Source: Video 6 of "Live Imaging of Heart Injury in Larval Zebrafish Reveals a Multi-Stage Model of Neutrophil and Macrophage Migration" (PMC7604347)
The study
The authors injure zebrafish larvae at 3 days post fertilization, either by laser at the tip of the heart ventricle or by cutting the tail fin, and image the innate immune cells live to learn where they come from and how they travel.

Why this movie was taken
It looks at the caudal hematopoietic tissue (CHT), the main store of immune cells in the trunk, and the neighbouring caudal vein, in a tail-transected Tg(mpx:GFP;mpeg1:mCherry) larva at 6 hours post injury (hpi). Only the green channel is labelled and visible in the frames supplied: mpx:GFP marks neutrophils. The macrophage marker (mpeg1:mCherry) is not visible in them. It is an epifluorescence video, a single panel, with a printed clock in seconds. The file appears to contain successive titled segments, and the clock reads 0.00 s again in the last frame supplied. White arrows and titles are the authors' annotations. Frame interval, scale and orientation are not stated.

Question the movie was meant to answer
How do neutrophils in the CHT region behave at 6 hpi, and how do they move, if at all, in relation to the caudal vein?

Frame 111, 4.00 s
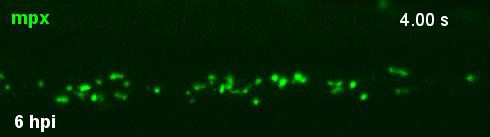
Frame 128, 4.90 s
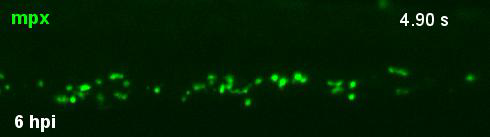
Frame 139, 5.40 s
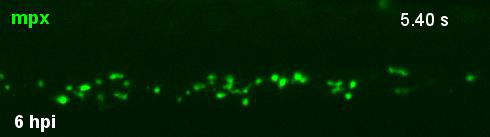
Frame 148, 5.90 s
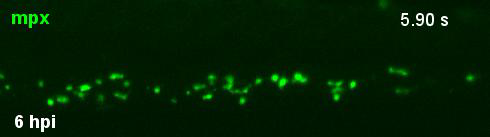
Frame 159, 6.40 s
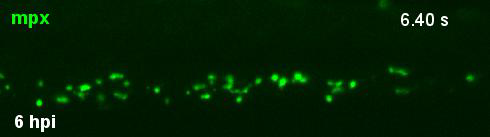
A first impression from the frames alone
A resident neutrophil lets go within a fraction of a second, stretching as if tethered, then turns over in the flow. Seen: the cell keeps its place until about 5.1 s, stretches with a thinner end pointing into the cluster, lies along the track by 5.4 s and has turned about half a revolution by 5.9 s. Its curved neighbour does not move or recoil, and no moving cell reaches it beforehand: the faint roller has already passed and the middle roller is still a few cell diameters upstream. Established: neutrophil crawling is far slower than this. Inference: a last attachment failed under blood drag, either a real exit through the vessel wall (only the final step seen) or detachment of a cell already in the lumen. Final release lasting tenths of a second would be missed by ordinary time-lapse.

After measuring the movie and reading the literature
A stored neutrophil breaks loose and tumbles away
In one wounded zebrafish larva, one neutrophil at the edge of its tissue store edges outward by about a pixel, breaks loose within a few tenths of a second, turns over as it moves off, almost stops again and stays mostly elongated; the authors had already labelled this cell's exit, but not these details.

What cannot be tested comes first. The vessel wall, the flow and the cell membrane are unlabelled, and no uninjured larva was filmed at this speed in the movies opened. So wall crossing, the force responsible and any link to the wound are inference.

The event is real but already reported: the third segment of this movie is titled 'Egress from CHT' and its arrow points at this neutrophil. The three segments are copies of one 10 s recording. Within it, 1 of 33 stationary spots leaves: one cell, one larva.

For about three seconds the neutrophil sits at the depot's lower edge. Then both its edges creep about one pixel towards the rollers' lane; none of 24 other stationary spots does so. 'Keeps its place until 5.1 s' is therefore nearly, not exactly, right. Between 5.1 and 5.2 s it pivots and by 5.5 s it is in the lane. Nothing visible stays behind and its neighbours do not recoil. No labelled cell strikes it; unlabelled blood cells remain possible.

The 'stretch' is only about 10%, for one or two frames. Motion blur alone does not explain it, because fast steps do not lengthen two other rollers, but overlap with the bright neighbour may. The cell is as long seconds later, so elongation does not show a tether. The turnover is better supported: about 186° between 5.4 and 6.0 s over 13 px, which fits a 4 px body rolling with little slip. The weakness is modest end-polarity and one large angular jump.

The first reader missed the sequel. The cell nearly stops at 5.9-7.3 s, looks round at 7.5-8.3 s, then is elongated and turning again. It is clearly elongated in 27 of 46 frames, against 2 of 266 for three other rollers. The near-stop is not special: the middle roller is almost as slow. The paper says exiting neutrophils 'became spherical'; this one did so only briefly.

Best account: a last attachment fails under drag, and the cell passes into sticky, stop-and-go rolling and not, in this clip, into free flow. Whether it crossed the wall here or was already inside the vein is close to even.

A macrophage in Video 7 leaves its place more slowly and then nearly stops; no second neutrophil release was found. Jumps after tether breakage and elongated rolling neutrophils are known in flow chambers, and late rear detachment in cells leaving vessels. What is left as new is one cell's kinetics and shape, a small addition to an event the authors reported.

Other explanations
1) Already intraluminal adherent cell letting go (45%; a version of the same detachment). For: its lower edge (92.8 px) adjoins the lane; leaves whole; other cells stop and go. Against: outward creep, authors' label; neither decisive.
2) Pushed off by an unseen cell (about 10%). For: unlabelled blood cells are invisible. Against: no labelled cell arrives; neighbours ≤0.3 px. Not testable further.
3) Active crawling (<3%). Against: up to about 45 px/s with rotation; the paper's trunk neutrophils go about 5-12 µm/min (Fig. 5G). Scale is unstated, but any plausible one leaves orders of magnitude.
4) Tether or stretched uropod (20%). For: thin trailing end at 5.2-5.3 s, +10% length; motion blur is not the cause by itself, since fast steps do not lengthen two rollers (7.7 vs 7.5 and 7.5 vs 7.5 px). Against: small, could include overlap with the bright neighbour; the same length returns long after release.
5) Artefact (<2%). Against: no drift, empty site afterwards, continuous position.

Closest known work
Nearest: PMC7604347 (source; opened in passages and figures), same cell and event named as egress. Left as new: only this cell's sub-second kinetics, turnover, near-stop and persistent elongation.
PMC4928115 (opened in passages): rolling mouse neutrophils jump forward when a tether breaks, and rolling cells are elongated. Same: sudden jump, elongation. Differs: in vitro, already rolling, tethers resolved.
PMC10431918 (opened in passages): mouse neutrophils elongate before the uropod detaches on leaving vessels. Same: rear detachment last. Differs: opposite direction.
PMC8453019 (opened in passages): zebrafish neutrophils counted in the caudal vein 6 h after tail cut. Same setting; no release events in the passages read.
PMC4504024 (abstract only): neutrophils re-entering venules, mouse.
PMC4474963 (abstract only): simulated rolling of non-round neutrophils.

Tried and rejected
Counting the loops as repeats: rejected, exact copies. Other releases in the clip: none in 32 other static spots, and the test does find the known one. Drift or splice: rejected. Labelled collision: rejected. Neighbour recoil and fragment left behind: none. My first draft blamed motion blur for the +10% stretch; the roller control does not support that, so a small real stretch or overlap with the neighbour remains. Elongation as proof of a tether: not supported. Near-stop as special to the released cell: not supported, the middle roller is nearly as slow. The middle roller also has 2 elongated frames. Rounding at 7.5-8.3 s as end-on view: poor fit, width rises to 6.9 px, but unresolved. Video 8 close-up: events not resolvable. Ten literature searches gave no open paper with sub-second neutrophil release from blood-forming tissue.

